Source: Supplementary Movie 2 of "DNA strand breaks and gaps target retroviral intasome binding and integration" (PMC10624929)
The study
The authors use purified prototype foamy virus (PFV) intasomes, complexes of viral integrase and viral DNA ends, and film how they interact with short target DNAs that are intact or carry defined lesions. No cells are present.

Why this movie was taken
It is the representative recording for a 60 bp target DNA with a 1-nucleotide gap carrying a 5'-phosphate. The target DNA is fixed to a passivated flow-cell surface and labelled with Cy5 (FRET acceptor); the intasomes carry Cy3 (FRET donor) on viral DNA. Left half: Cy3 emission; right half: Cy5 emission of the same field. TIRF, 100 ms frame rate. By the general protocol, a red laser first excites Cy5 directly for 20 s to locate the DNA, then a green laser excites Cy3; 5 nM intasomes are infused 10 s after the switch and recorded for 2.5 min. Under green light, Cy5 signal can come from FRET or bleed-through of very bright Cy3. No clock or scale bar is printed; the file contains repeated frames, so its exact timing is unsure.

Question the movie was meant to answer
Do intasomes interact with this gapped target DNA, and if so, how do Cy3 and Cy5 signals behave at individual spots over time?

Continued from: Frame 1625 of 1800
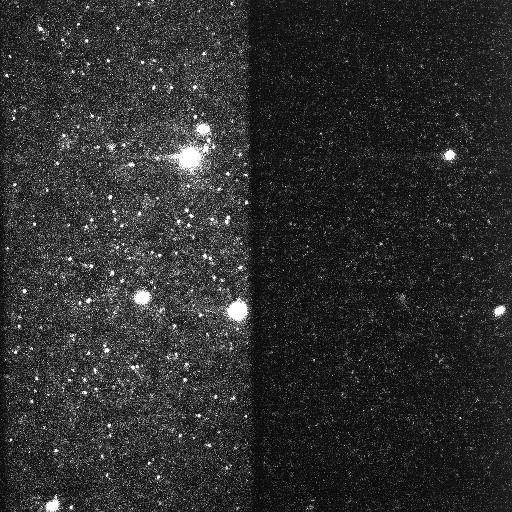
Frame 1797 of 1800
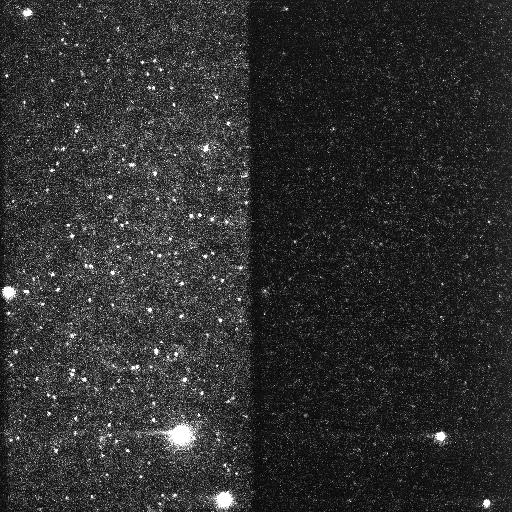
Intasomes end the movie visiting the gapped DNA mostly briefly, with a few held much longer. By file timing, about 2.5 minutes have passed since delivery, which matches the planned recording. Over these last 17 s some 220 paired visits begin, against about 23 at displaced positions, and nine in ten last no more than 2 s. Live pairs are about 21 at the start and 15 at the end. The complex formed near 118 s still has Cy3 and Cy5 at the close, more than 60 s after it arrived, and at least two pairs formed in this interval have lasted over 10 s. More than a hundred Cy3 points away from DNA recur at both ends and are mostly surface-stuck.

Probable aggregates fall, then increase again, and one is elongated, as if it moved during the exposure. This looks like drift in and out of the illuminated layer, not progressive clumping.

The lack of build-up argues against widespread, lasting strand transfer on this target. It does not argue against the gap holding some intasomes well past an ordinary search, which the long pairs show directly; whether those few are engaged at the gap or covalently joined cannot be told from light alone.

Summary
PFV intasomes diffuse to a DNA target, sample it and usually release it. Strand transfer needs the target bent in the integrase active site; the 1-nucleotide gap may supply a hinge. Until about 18.8 s, direct red excitation shows about a thousand stable Cy5-labelled DNAs. Green excitation then reveals background Cy3 points that coincide with DNA only by chance, and leaves a weak directly excited Cy5 signal at the targets. Labelled material enters at about 29.4 s and flow stops at about 35 s. From the first second of infusion until the end, DNAs gain Cy3 together with a Cy5 rise: about 1,900 visits of 0.6 s or longer, on roughly 790 targets, against about 190 at displaced positions. Most last a second or two, but a small minority hold for 10 to 60 s. Live pairs settle near 20 at a time by about 50 s and do not build up. Many other Cy3 points lie away from DNA and slowly increase after the first minute. Probable aggregates drift through, producing Cy5 bleed-through. Times assume 100 ms per file frame, which fits the protocol's steps.

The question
Yes. Intasomes interact with this gapped DNA, mostly transiently. At a target, Cy3 and Cy5 usually rise within the same 0.3 s sampling step and fall together (for example frames 1207 to 1336 at one DNA), as docking near the acceptor and departure would produce; Cy3 bleaching can mimic the loss. The median visit is about 1.2 s and 89% last 2 s or less, counting only visits of at least 0.6 s, which is similar to the 2.1 s search lifetime on linear DNA [PMC4848512]. Many DNAs are visited repeatedly. Of 69 visits longer than 5 s, 39 lose both signals together, 23 lose Cy5 first, mostly as acceptor bleaching would produce, and 7 remain at the end. Cy3 points of equal brightness away from DNA give much less Cy5, so bleed-through does not explain the pairs. In the companion recording of intact duplex (Supplementary Movie 1), the same measurement finds only about 40 paired visits on about 800 targets, although surface-stuck Cy3 is similarly common, so the gap probably raises docking strongly. This compares one recording of each; bright Cy3 is clipped in the file, so FRET efficiency and opposite changes of donor and acceptor cannot be judged.

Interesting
1. A few intasomes stay far longer than the rest. About 40 visits (2%) exceed 10 s, and visits over 5 s account for about half of all paired bound time. One complex keeps both signals from about 118 s to the end; another pairs for about 52 s before Cy5 goes dark while Cy3 stays. I am confident that they are held, not what holds them. A high-salt wash, catalytically inactive integrase or a strand-transfer inhibitor would separate tight docking from covalent joining, and brief red pulses would check the acceptor.

2. Most long-lived Cy3 points lie away from DNA. The fixed emitter predates infusion, so it is not an infused intasome. Others increase by about a third between about 50 s and the end here but not in the intact-DNA recording. Confidence that they rise here is moderate; that they are surface-stuck intasomes is a guess. Surfaces without DNA and repeated recordings would test it.

3. Very bright drifting bodies suggest multi-intasome aggregates. They are about as common in the intact-DNA recording, so they do not depend on the gap. Confidence is moderate for many dyes per body, low for self-association, and growth is not shown. In other work the outer carboxyl-terminal domains promote aggregation and high salt or protocatechuic acid reduces it [PMC6333793], so varying these, or imaging labelled viral DNA alone, would test this.

